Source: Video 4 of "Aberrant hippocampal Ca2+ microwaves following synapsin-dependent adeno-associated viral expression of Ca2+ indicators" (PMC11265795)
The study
The authors use two-photon microscopy in living mice to record neuronal calcium activity after adeno-associated virus (AAV) delivery of genetically encoded calcium indicators. They compare brain regions, indicators, virus doses, times after injection and mouse lines, across four institutes, to ask whether the way the indicator is expressed affects the activity recorded.

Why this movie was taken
It is an early time point, about 2 weeks after injection, in a mouse about 2 months old, heterozygous for Scn2a A263V (a model of genetic epilepsy). The virus, AAV1, carries GCaMP6s under the synapsin promoter; GCaMP6s gets brighter when calcium rises. One greyscale panel shows hippocampal CA1, stratum pyramidale (the cell body layer), around 100 µm below the hippocampal surface. Field of view about 450 x 450 µm; excitation 940 nm; acquired at 15 frames/s, played at 5 times acquisition speed. No clock or scale bar is visible in the two frames supplied, and the real time per movie frame is uncertain.

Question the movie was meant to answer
What does calcium activity in CA1 look like, in space and time, at this early stage of indicator expression?

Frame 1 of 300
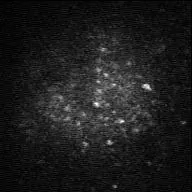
CA1 pyramidal neurons, seen here in their densely packed cell body layer, fire sparsely in a healthy hippocampus: place cells and sharp-wave ripples recruit selected, spatially scattered cells, while local interneurons restrain their neighbours. Each action potential opens voltage-gated calcium channels. Calcium binds GCaMP6s, which brightens and then fades over roughly a second, so the reporter follows bursts better than single spikes. The synapsin promoter restricts the indicator largely to neurons, including interneurons. Scn2a encodes the sodium channel NaV1.2, and the A263V variant is known as a gain of function that can raise excitability. The animal's genotype and the indicator itself, which also buffers calcium, could therefore both shape what is recorded.

At this moment a scattered minority of cells is bright, as compact spots about the size of somata, over a faint haze that probably combines dim cells and neuropil. One arc-shaped profile hints at cytoplasmic indicator around a darker nucleus. No large group of adjacent cells is bright together. A single frame cannot separate high calcium from high expression, and the dark margins may reflect uneven expression, layer curvature or optics. The coming frames will test whether cells flicker independently or neighbours activate together.

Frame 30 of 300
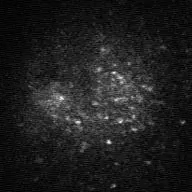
CA1 activity is changing hands between cells, and toward the end of the interval one neighbourhood begins to brighten together. Two of the brightest somata, one central and one lateral, fade gradually, as expected when firing slows, calcium is pumped out and GCaMP6s releases it. Other cells brighten, including a short row of neighbours in the upper part of the labelled area. Several somata stay bright throughout, so they probably combine strong expression with steady firing or high resting calcium.

The new feature is a patch around the earlier arc-shaped profile, where a bright spot now sits in a diffuse glow several cell diameters wide. The glow strengthens late and is too broad for one soma; it probably sums neuropil and out-of-focus neurons, suggesting shared local input or synchronous firing. A focal shift could contribute, since the pattern changes elsewhere too. If the glow spreads to adjoining tissue, coordinated recruitment becomes more likely than independent flicker.

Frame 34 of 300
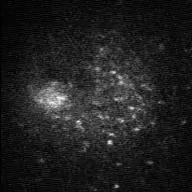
The CA1 neighbourhood that had begun to glow now shows a strong collective calcium rise. GCaMP6s brightens steadily across a patch roughly 80 µm wide, from a faint haze around one bright spot to a nearly filled domain with several bright points inside. The domain mostly intensifies within its original footprint, so the wider spread I suggested watching for has not yet happened.

Scattered cells elsewhere keep largely independent patterns, and one soma well outside the patch lights up beside a persistently bright cell. This makes a focal shift a weaker explanation and argues against a field-wide seizure at this moment. The filled texture suggests that somata and surrounding neuropil are rising together.

Shared synaptic drive, weakened local inhibition or potassium build-up could couple these neighbours, while the Scn2a variant or indicator expression might lower their threshold. These frames cannot separate those causes, nor show whether action potentials alone supply the calcium.

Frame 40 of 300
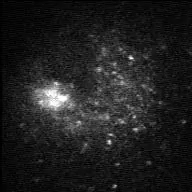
The CA1 domain keeps accumulating calcium: GCaMP6s climbs fairly steadily until the core is almost uniformly bright and individual cells inside it merge. The rise has continued since the glow first appeared, so sustained or repeated firing, perhaps with calcium released from internal stores, fits better than one shared burst. The core is now near display saturation, which hides any further increase or timing differences between its cells.

The domain still grows more in strength than in area. A soma on its upper edge becomes distinct, and its fringe toward the centre of the field brightens slightly. A faint, diffuse haze also appears in the tissue below and beside it, a tentative hint of recruitment but not yet a clear travelling front. The neighbouring dark tissue stays dim, perhaps because few cells there express indicator.

Farther away, one soma switches on late and stays bright while several others fade. Those cells therefore still act independently, and the strong calcium rise remains local.

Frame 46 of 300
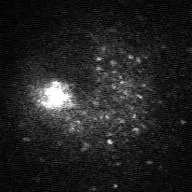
The CA1 domain is still loading calcium, and its rim is now being drawn into the strong rise. GCaMP6s brightens until the core is uniformly saturated, so the true peak and timing of its cells are hidden, but the edge remains readable. There, small ring-like profiles stand out at the upper and outer borders, consistent with somata whose cytoplasmic indicator surrounds a darker nucleus. This supports cell bodies taking part, not just neuropil.

The fringe brightens mainly above and toward the centre of the field, while part of the opposite fringe dims slightly. That may be early, uneven recruitment, but the advance is less than about a cell or two. The haze below has not clearly strengthened, which weakens my earlier hint of recruitment there.

Elsewhere a soma near the upper cluster switches on and stays bright while a nearby one dims. The surrounding network therefore keeps its sparse, mixed activity, and the strong rise remains confined, perhaps by local inhibition or limited connectivity.

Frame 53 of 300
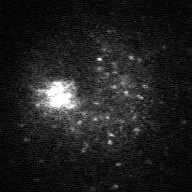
The CA1 domain has begun to travel rather than just load calcium: cells on the side toward the centre of the field join while those on the opposite side start to recover. GCaMP6s fills in the inner upper corner and inner edge by roughly one cell diameter, about 10 µm. The outer lower flank, where ring-like somata stood out, fades late in the interval, and patchy texture returns to the saturated core. Somata elsewhere hold their positions, so tissue drift does not explain the shift. This strengthens the earlier hint of asymmetric recruitment and revises my picture of a stationary, confined domain.

A slowly moving front suggests that active cells prime their neighbours, perhaps through local synapses or potassium build-up. Behind it, firing probably drops through adaptation or inhibition, and calcium is cleared.

Outside, a soma lights up beside the persistently bright cell, while others fade. That sparse activity continues, so the network has not been recruited as a whole.

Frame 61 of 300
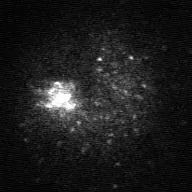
The CA1 domain is now recovering from its outer and upper sides while cells along its lower border stay active or join late. GCaMP6s first fills in both lower corners, then fades: the outer flank, recruited earliest, falls first, and the upper inner corner that had just joined has also passed its peak. The merged core breaks up into separate bright points and darker gaps, with the strongest signal in the lower inner part. Recruitment has therefore turned downward rather than continuing steadily toward the centre.

The tissue just below also gains a diffuse haze, reviving the hint I had discounted, though no distinct somata there light up strongly. It may be neuropil receiving the domain's output or early recruitment, but some is probably light spread from the saturated core, since sparsely labelled tissue beside the domain is veiled too. The staggered fading suggests that firing stops locally, perhaps through adaptation or returning inhibition, and that pumps then clear calcium.

Elsewhere, two lateral somata brighten. Many lower and marginal cells dim together, which a small axial shift of the plane explains better than all of them falling silent at once.

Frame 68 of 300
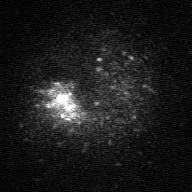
The calcium wave is now clearly moving into new CA1 tissue: neurons below the original domain switch on while its upper part keeps recovering. In the lower border zone, GCaMP6s first rises as haze, then bright, soma-sized points appear and merge into a lobe extending about 25 µm, or two to three cell diameters, down and toward the centre of the field. The lobe strengthens while the core above it fades, so light spread from the core cannot explain this rise; these neurons are being recruited.

The upper cells fade gradually, and the saturated core contracts to a compact remnant that links old and new territory. Recruitment of adjoining tissue takes many movie frames, too slow for axonal conduction alone. Some local build-up, perhaps of extracellular potassium or recurrent excitation, probably has to bring each group to threshold, while adaptation or inhibition quiets cells behind.

Farther away, one soma on the inner side brightens late, so sparse activity persists outside the wave. The lower marginal cells go on dimming together, as expected if the plane is still shifting slightly.

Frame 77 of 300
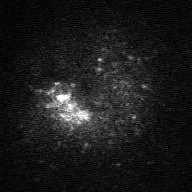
The calcium wave is advancing diagonally through CA1, drawing in cells on the lower inner side as neighbours behind it recover. GCaMP6s first rises there as a dim haze, then strengthens late in the interval into a compact bright group, moving the strongly active edge about 20 µm, or roughly two cell diameters. The middle of the domain dims into a patchy bridge, and the outer part of the lower lobe also loses signal. Activity is therefore being handed on more than spread outward in all directions, consistent with local recruitment followed by adaptation or inhibition.

Recovery is uneven. The upper cells fade enough to reveal separate points around a darker gap, yet the old core stays saturated as it shrinks. Its cells may still be firing, clear calcium slowly or simply express more indicator.

The front skirts the dim central tissue, where sparse expression could hide participants. Outside, the inner soma that had brightened fades and an upper lateral one dims, while others stay lit, so the wave remains local.

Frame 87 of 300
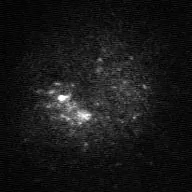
The calcium wave has paused and is subsiding: CA1 neurons at its lower inner front reach their brightest early in the interval, then dim, and no distinct new group lights up beyond them. GCaMP6s also falls across the bridge and outer lower lobe, leaving weak points and splitting the merged activity into two islands, the old core and the front. Because the front cells fade nearly in place, firing has probably slowed there too while pumps clear calcium. Either recruitment is failing or the next cells have not yet reached threshold. No clear haze builds ahead of the front, although sparse expression there could hide it.

The old core shrinks to about one or two somata with a short extension, yet stays saturated. This site stood out only modestly in the opening frames and became bright as the wave began, so strong expression alone does not explain it. Its cells probably hold calcium high for longer than their neighbours, through continued firing or slow clearance; saturation hides whether they have already begun to decline.

Outside, the central pair of somata dims at the end, with no sign of broader recruitment.

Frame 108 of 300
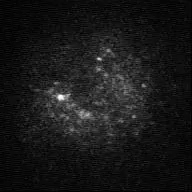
The calcium wave is dying out in CA1, so recruitment has probably failed at the lower inner front rather than just paused. GCaMP6s there fades steadily, without moving on, from a bright merged group to a faint, patchy cluster, and the outer lower lobe and the bridge sink toward the background. The gradual, in-place decline fits neurons that have stopped firing strongly while pumps clear calcium and the indicator releases it. Spent excitation, inhibition ahead of the front, or sparse connections could have stopped the spread.

The old core is reduced to roughly one bright soma with a short, flickering extension. That soma has now left saturation and begun a slow decline, but it remains far brighter than before the wave. Since its expression cannot have changed in so short a time, its calcium is probably still raised, through residual firing or unusually slow clearance.

Meanwhile, the upper soma of the central pair brightens partway through and stays lit, and another appears above it by the end. They lie more than 100 µm from the front across dim tissue, so independent sparse firing is likelier than continued propagation. A faint haze on the lateral side late on is too weak to call recruitment.

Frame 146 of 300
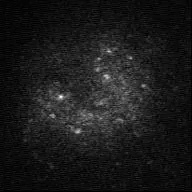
CA1 has returned to sparse, cell-by-cell activity, and the calcium wave has ended without recruiting new tissue. GCaMP6s at the lower inner front fades into a weak, patchy haze early in the interval and does not rebuild into a bright group, so recruitment probably failed there as cells stopped firing and cleared their calcium.

The remnant of the old core also loses its extension and shrinks to one dimmer soma. Its decline is smooth and still unfinished, long after its neighbours recovered, so this cell is probably clearing wave calcium slowly or firing less and less rather than simply expressing more indicator.

Single somata now take turns. One in the interior, where a central soma was bright in the opening frames, lights up briefly; an upper lateral one follows and then dims; and a cell in the upper row brightens late. By the end another lights up below the spent front, while one below the old core, faintly lit for much of the interval, is slightly brighter. None ignites its neighbours, suggesting that inhibition or adaptation is again containing local excitation, although firing itself continues.

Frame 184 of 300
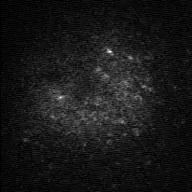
CA1 stays in its sparse state, and the tissue the wave crossed shows no second collective rise. The soma below the spent front fades over the first half of the interval, and the one below the old core sinks gradually to a weak point, so these were isolated transients rather than a renewed wave. The lower soma of the central pair also declines, while a cell in the upper row brightens in steps and remains the strongest, suggesting repeated bursts without recruiting its neighbours.

The old-core soma keeps dimming slowly and is approaching, but has not reached, its level before the wave. Such a long, smooth tail fits slow calcium clearance or dwindling firing in this one cell, rather than a fixed bright baseline from strong expression.

By the end, the lower and lateral tissue looks slightly more granular, with many faint points. This could be weak, distributed activity or a small focal change; it lacks the compact, strengthening haze that preceded recruitment earlier. The quiet fits restored inhibition or lingering refractoriness, which these frames cannot separate.

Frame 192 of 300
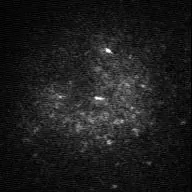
A CA1 neuron on the inner edge of the dim central tissue, roughly 90 µm from the old core, has gone from undetectable to one of the brightest profiles here. GCaMP6s first rises there as a small point, then strengthens and lengthens over several frames, suggesting continued firing rather than one brief spike burst. The profile reaches about 25 µm, longer than a typical pyramidal soma, so it may include a process in the plane, an adjoining cell, or an interneuron with an elongated body; motion during scanning could also stretch it.

The rest of the change is probably the imaging plane returning toward where it began. Somata in the dark margins and a ring-like soma below the labelled tissue, all visible in the opening frames and then lost together, reappear together, while fine texture brightens across the whole lower tissue. That granularity is therefore poor evidence of distributed activity. The elongated profile was not bright in the opening plane, so a real calcium rise remains the better reading for it.

The upper-row cell intensifies too, while the old-core soma changes little. A faint haze lies just beneath the elongated cell, but the tissue between the two brightest cells does not fill in, so no travelling front links them.

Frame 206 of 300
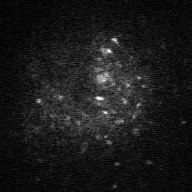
CA1 is starting a second local collective rise, but not beneath the elongated cell. GCaMP6s builds gradually in the tissue between the upper-row cell and that cell, growing from faint haze into a mottled patch about 35 µm across, centred about 45 µm above it. The haze beneath the elongated cell stays weak. Several small profiles inside the patch brighten with the haze, as in the first domain's early phase, suggesting that neighbouring somata and neuropil share excitation. It lies over 100 µm from the old core with no front linking them, so an independent origin is likely.

Before the patch becomes strong, several scattered lateral somata light up within a few frames of each other, faster than the plane shift that was bringing marginal cells back into view. Such near-synchrony suggests brief shared input, possibly ripple-like, though calcium imaging alone cannot show that. Most then dim, but lower tissue and marginal cells also begin to fade late in the interval, so some of this loss is probably the plane slipping away again. Whether the event primed the patch remains a guess. A soma above the upper-row cell and one on the opposite flank brighten and stay lit, and another appears late below the elongated cell. Sparse firing therefore continues around the focus.

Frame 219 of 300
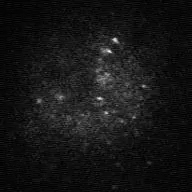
The second CA1 focus is failing to build into a wave: its cells are already recovering after a weak collective rise. GCaMP6s in the patch declines gradually from the start of the interval, leaving faint separate profiles. One soma-sized point near its upper inner edge stands out for a while, then dims too. The footprint neither widens nor moves, so the event was probably close to its peak as the interval began. Excitation probably stayed too weak to recruit adjoining cells, or inhibition and adaptation cut it short.

The elongated cell weakens and shortens, as expected once firing slows and calcium is cleared. Most of the scattered lateral and lower somata fade as well, but the marginal cells vanish with them, so here the plane is probably moving away and their firing cannot be judged. The patch and the elongated cell outlast that shift, so their slower decline reads as calcium recovery. The soma above the upper-row cell stays bright, and a few others remain lit, so sparse activity continues.

At the end, the old-core soma shows an arc-shaped profile in a faint halo. This recalls the setting in which the first wave began, but the cell has been flickering, so renewed recruitment is only a possibility.

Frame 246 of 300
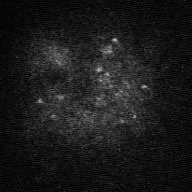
A third CA1 neighbourhood is probably beginning a collective calcium rise, this time in previously quiet tissue about 95 µm above the old core. GCaMP6s appears there as a faint haze midway through the interval, then strengthens to span about 60 µm, with a small bright point near its inner lower edge. Few separate somata stand out, so neuropil or cells out of focus may contribute most. Dark tissue separates it from the old core, whose halo has faded, so renewed spread from that cell is unlikely. A slight axial shift could also add haze, since broad texture changes elsewhere, but the continued strengthening favours activity.

I called the second focus failed too early: it never becomes a wave, yet its cells stay mottled and active, and a soma at its upper edge brightens late. Shared excitation there may persist below the level needed for spread.

The elongated cell fades almost completely, and the soma above the upper row dims after an early peak. Weak granular signal also increases laterally, perhaps distributed activity.

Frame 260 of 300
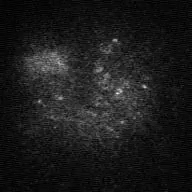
The third CA1 focus is now a clear collective calcium rise, and it is travelling downward and away from the field's centre. GCaMP6s strengthens progressively and the haze extends outward and down, while its uppermost part fades, so its centre of activity moves about 20 µm. Upper tissue rises before lower tissue in an orderly sequence, as expected of local recruitment. The edge facing the centre barely moves. Somata elsewhere stay recognisable and show no matching broad brightening, which weakens the focal-shift explanation I raised.

Unlike the first domain, this one stays fine-grained and far from saturation, with only one bright point near its inner edge. Its signal therefore probably comes mostly from neuropil or neurons out of focus. A wave running in adjoining layers could produce this without strong firing of the cells in view.

In the second focus, the upper soma dims, but a close pair of bright profiles appears late just beyond its lower lateral side. A thin, elongated profile near the lower border, perhaps a neurite, brightens abruptly and fades. Neither links to the third focus.

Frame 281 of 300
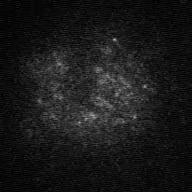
The third CA1 focus is recovering after peaking near the start of the interval, while its leading edge drifts a little farther down and then dies. GCaMP6s fades first in the upper and outer haze; tissue along the upper edge of the first domain peaks several frames later, though only weakly, so the event behaved as a faint travelling wave that weakened as it advanced. It stops roughly 20 µm above the old-core soma, which changes little. Refractory tissue where the first wave passed, or simply too little drive, could have stopped it.

The bright point near the inner edge outlasts the haze, which fits a separate cell lying within a larger pool of activated neuropil or out-of-focus neurons.

As this focus subsides, a patch about 30 µm wide appears midway through the interval in the lower central tissue, close to where the first wave stalled, and stays mottled. Cells around the second focus and at the elongated profile's site also brighten modestly, while the close pair fades early. No front links these sites to the third focus, so separate weak recruitment or a shared change in excitability is likelier than direct spread. A small axial shift could contribute to the finer texture.

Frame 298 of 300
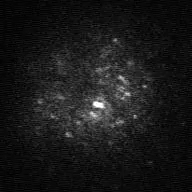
A fourth local recruitment may be starting in CA1, centred not on the elongated cell but on a neighbour about 15 µm below it. This is the site of the central soma that was bright in the opening frames. GCaMP6s stays weak there for most of the interval, then jumps to saturation within a few frames across a profile 25-30 µm long. So abrupt a rise fits an intense burst, perhaps with an adjoining cell joining in. A halo then strengthens around it, though some of that is probably light spread from so bright a source, and the patch below condenses into a bright, soma-sized profile inside the same glow. No front has formed, and only a couple of frames remain.

Earlier, the group beside the second focus lights up, including cells near the former close pair, and stays active as a short chain that weakens later. A soma below the tissue the first wave crossed also switches on abruptly, almost together with the new bright cell, yet far from it. Dimmer tissue separates all these sites, so shared excitability or input is likelier than direct spread.

The third focus fades further, and a lateral soma flares then dims. Excitability thus keeps shifting between small neighbourhoods within sparse activity; genotype and indicator effects remain inseparable here.

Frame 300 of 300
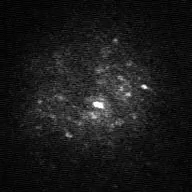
The possible fourth CA1 focus holds but does not spread before the recording ends. Its central cell stays saturated, so any further calcium rise in it is hidden. Its halo persists without clearly widening, and the soma-sized profile below shows no lasting change. These few frames are too short to tell a stalled focus from the slow loading that preceded the first wave.

The clear change is a single lateral soma about 115 µm away, where GCaMP6s climbs from faint to near saturation in two steps, suggesting a strong burst. It lies where a lateral soma was among the brightest in the opening frames, so it is probably the same cell firing again. The tissue between does not fill in, and the nearer chain of cells weakens at its upper end, so independent firing is likelier than spread.

Across this recording, CA1 combines sparse firing with several local collective rises. The first travelled clearly and strongly; the third travelled more weakly, as diffuse haze. This movie alone cannot assign that pattern to Scn2a, the indicator or both.

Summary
CA1 neurons normally fire sparsely. Action potentials admit calcium, GCaMP6s brightens, and pumps then clear the calcium. This pattern holds at frame 1. From about frame 30, one neighbourhood loads calcium together, reaching a domain roughly 80–100 µm wide with a saturated core by frames 46–53. Its active zone then moves: inward at frame 53, downward by frame 68 and diagonally to frame 77, while cells behind recover. It stalls around frame 87, fades by 108 and is gone by 146, except in one old-core soma that needs until about frame 230 to approach its earlier level.

Sparse firing returns. A second, weak focus peaks near frame 206 and stays in place. A third, diffuse one appears near frame 230, moves downward and outward by 260 and fades by 281. A fourth may start at 298, beside the elongated cell that fired from frame 188, and remains local at frame 300. Slow local recruitment, ended by inhibition or adaptation, would explain this, but that is inference. Many marginal cells disappear together around frames 55–75, return at 184–200 and vanish again by about 220; this is probably a small axial shift, not firing.

Real durations are uncertain. If each movie frame is one acquired frame, the first wave lasted about 5 s; if frames were skipped or averaged fivefold, about 26 s. Fronts advance about 1–3 µm per movie frame: roughly 15–50 or 3–10 µm/s.

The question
At this early stage, CA1 calcium activity combines two patterns. Scattered somata brighten and fade largely independently throughout (frames 1, 146, 184), with one brief near-synchronous event (about frame 197). Over this background, neighbouring cells and neuropil sometimes rise together in patches tens of micrometres wide. One patch became strong and travelled slowly (frames 34–87, clearest at 53–77); another travelled weakly (246–265); one stayed in place (206–219). None recruited the whole field.

The movie answers the descriptive question clearly for this animal and plane. On its own it cannot assign a cause, but the study's companion movies help. A wild-type mouse about 4 weeks after the same vector also shows slow travelling CA1 waves, so the Scn2a variant is not required. A wild-type mouse given a red indicator shows moving active patches too, so GCaMP6s itself is not required either. A mouse of this Scn2a line at about 7 weeks shows a larger wave that crosses much of the field, which fits growth with expression time, age or both. A263V raises excitability in a gene-dose-dependent way, with a self-limiting phenotype in heterozygotes (PMC13651182), and could still modify the waves. No virus-free control is shown, display gain may differ between movies, and single recordings cannot show how common these events are.

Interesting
1. Recruitment is far slower than axonal conduction. A potassium-diffusion model gives fronts near 0.03 mm/s, against tenths of mm/s for seizure fronts (PMC7147746), so local ion build-up is possible here if the movie shows every acquired frame. The slowness is well supported, the cause a guess. Haze did precede bright somata in new tissue (frames 61–68), but part of it near saturated cells is spread light. Test with fast multi-plane imaging, a potassium sensor, and local glutamate-receptor or sodium-channel block.

2. The foci had different fates: the first travelled strongly, the second stalled, and the third travelled as fine-grained haze with few clear somata (frame 260), stopping near tissue the first wave had used. Local inhibition, refractoriness, connectivity or imaging depth may decide the outcome. The difference is clear; its cause is a guess. Test by imaging the volume with labelled interneurons and silencing them locally.

3. The old-core soma brightened a few frames ahead of its neighbours, then stayed raised for well over 100 frames after they recovered. It was only modestly bright before, so strong expression alone does not explain it. It could seed events, fire on, or clear calcium slowly. Moderately sure of the time course, unsure of the cause. Test by patching or ablating such cells, with a calcium-insensitive fluorophore to report expression.

